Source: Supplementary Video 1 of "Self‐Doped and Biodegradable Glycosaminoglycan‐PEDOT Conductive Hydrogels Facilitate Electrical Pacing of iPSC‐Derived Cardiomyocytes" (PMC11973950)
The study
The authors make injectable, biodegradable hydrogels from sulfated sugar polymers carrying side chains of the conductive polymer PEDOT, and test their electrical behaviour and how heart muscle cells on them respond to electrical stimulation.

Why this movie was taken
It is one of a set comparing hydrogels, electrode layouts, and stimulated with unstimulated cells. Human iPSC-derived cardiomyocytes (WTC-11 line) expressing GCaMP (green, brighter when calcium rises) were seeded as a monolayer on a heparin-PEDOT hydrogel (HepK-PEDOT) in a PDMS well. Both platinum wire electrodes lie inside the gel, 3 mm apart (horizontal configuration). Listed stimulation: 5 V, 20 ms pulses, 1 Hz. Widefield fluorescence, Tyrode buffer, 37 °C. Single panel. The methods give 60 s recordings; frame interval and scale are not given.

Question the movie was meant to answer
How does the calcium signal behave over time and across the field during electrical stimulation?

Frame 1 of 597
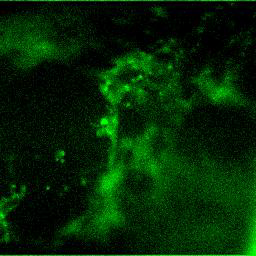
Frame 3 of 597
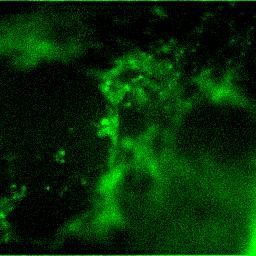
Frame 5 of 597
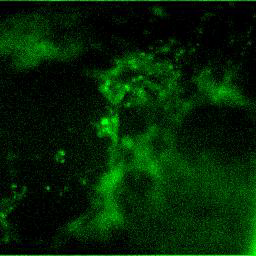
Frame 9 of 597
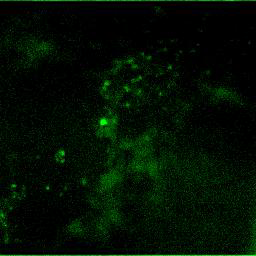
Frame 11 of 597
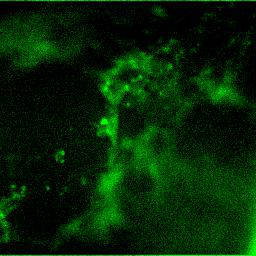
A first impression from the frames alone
Paced tissue creeps one way toward the ring, on top of beat-by-beat motion. The strand and lower masses move steadily toward the ring at matched phases of the beat. The notes put the lowest mass at about 7% of the field width, against about 1% for the side islands and isolated body. The unstimulated movie of the same field shows almost no creep. Uneven motion rules out stage drift as the whole cause. Candidates are incomplete relaxation at the doubled beat rate that ratchets the tissue shorter, gel that yields viscoelastically under repeated pulls, or gel that swells, shrinks or softens under voltage. If the cause is electrical, the material is acting as an actuator as well as a conductor. The background does not mention this.

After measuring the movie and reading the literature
Some paced heart tissue slides steadily one way
In two of four paced recordings, part of the heart-cell layer slid one way for a minute on top of its beating, in one of them on a gel without the conductive polymer, but whether the cells, the gel or the electrodes cause the slide is not settled.

The decisive tests cannot be run on these files: no beads in the gel, no pulses without cells, no blocked contraction, no film after pacing. One test I could run went against my first reading. If tissue simply retracts at bare edges, Movie 3 should creep: it is paced at 1 Hz and has 11 gaps. None of 366 tracking points near them moved more than 4 pixels, and in Movie 1 near-gap points crept no more often than far ones. Two islands beside bare areas in Movie 1 also stay nearly still.

The motion itself is real. The tissue beats every ten frames, matching 1 Hz. At matched phases the lowest mass moves about 16 pixels, 6.4% of the field, the strand 13, the ring 4, and islands and an isolated body about 2; relaxed frames agree. Relative to that non-beating body, the lower mass moves 14 pixels, against under 1 at peak in the unpaced movie of the same field. A common drift of about 2 pixels lies underneath. The ring shares the direction, so 'toward the ring' is loose.

It occurs in two of four paced movies. Movie 5, on gel without PEDOT, creeps up to 14 pixels with a burst at 10-25 s. Movie 3, on PEDOT gel, is still; Movie 9 only drifts smoothly by about 2 pixels. PEDOT is therefore not needed, and neither PEDOT nor a 1 Hz beat is enough. Of two unpaced movies, neither creeps strongly; Movie 6 has about 2 pixels at two of five points at peak, but 1 or less at relaxation.

The cause is untested. Cell tension acting where the hold on the gel is weak is my weak preference: nearby small bodies move little, and the supplement shows attachment depends on coating. An electrode effect remains close behind: creep appears in both movies at 5 V or more and in neither at 4.5 V or less, and both have the two wires in the gel. With four movies differing in gel, layout and field, this is a correlation only. Baselines were filmed before stimulation, and tissue is already displaced along the creep axis when paced filming starts; earlier voltage steps or repositioning could explain that. Gel yielding also survives, because the depth of the small bodies is unknown.

The text passages read, Figure 4, the supplement and video list do not report the motion. The nearest paper I opened describes a scaffold designed to actuate at 5 V (PMC7868160). What remains new is modest: local one-minute creep in two of four paced movies.

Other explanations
1. Electrode or pulse effect on gel or its bond to cells: gas, pH, local swelling or softening, independent of PEDOT (about 30%). For: creep in 2 of 2 paced movies at >=5 V and 0 of 2 at <=4.5 V; both are horizontal; a bright wedge absent in Movie 2 advances about 3 px late in Movie 1. Against: horizontal Movie 9 only drifts smoothly; no bubble seen; steep local gradient. Four movies, with voltage, gel, layout and field differing, cannot isolate this.
2. Gel yields under cell pulls, no electrical role (about 17%). For: graded motion; gel reported self-healing after 500% strain. Against: nearby small bodies move little, but their depth and attachment are unknown.
3. PEDOT-specific actuation (about 3%). Against: non-PEDOT Movie 5 creeps, HepK-PEDOT Movie 3 does not.
4. Incomplete relaxation at 1 Hz as sole cause (about 5%). Against: Movie 3. Diastolic fluorescence falls, but bleaching confounds it.
5. Stage drift, tilt or defocus (about 5%). Explains the shared 1-2 px and perhaps Movie 9; not 14 px local motion.

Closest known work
Nearest opened: PMC7868160 (keyword passages), a PEG-acrylic acid scaffold made to actuate at 5 V with stem cells. Same: hydrogel, cells, 5 V. Differs: intended actuation, no cardiomyocytes or pacing.
PMC9299844 (passages): hiPSC-CM sheets attached, deliberately detached, or on soft gel. Same: attachment governs visible motion. Differs: twitch shape, no creep under pacing.
PMC7511828 (title and abstract opening only): motion vectors of paced hiPSC-CM sheets. PMC13712214 and PMC7015902 (openings only): field-driven hydrogels.
Left as new: only the one-minute local creep in 2 of 4 paced movies, without a shown cause. Seven searches gave no report of it; the search covers titles and abstracts only. That contracting cultures can pull loose is general knowledge, not tested here.

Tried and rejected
Edge rule (tissue beside gaps creeps): failed, 0 of 366 near-gap points in Movie 3, and near = far in Movie 1; the detector found no gaps in Movies 5 and 6, whose background is bright, so it says nothing there. My earlier description of Movie 3 as a dense field without gaps was wrong. Movie 6 same-direction creep: at (65,185) 2.3 px at peak but 0.5 px at diastole, so partly beat-shape change. Uniform shrinkage of Movie 1: affine gradients near zero. PEDOT actuation and rate alone: against Movies 5 and 3. Calcium overload: signal falls, bleaching confounds. Whether steps occur at pulse or contraction: not resolvable at 10 fps and 0.25 px per beat. Movie 9 drops to every-second-beat responses mid-movie, but its drift is too small to use. A check gave no output; rerun as a check.

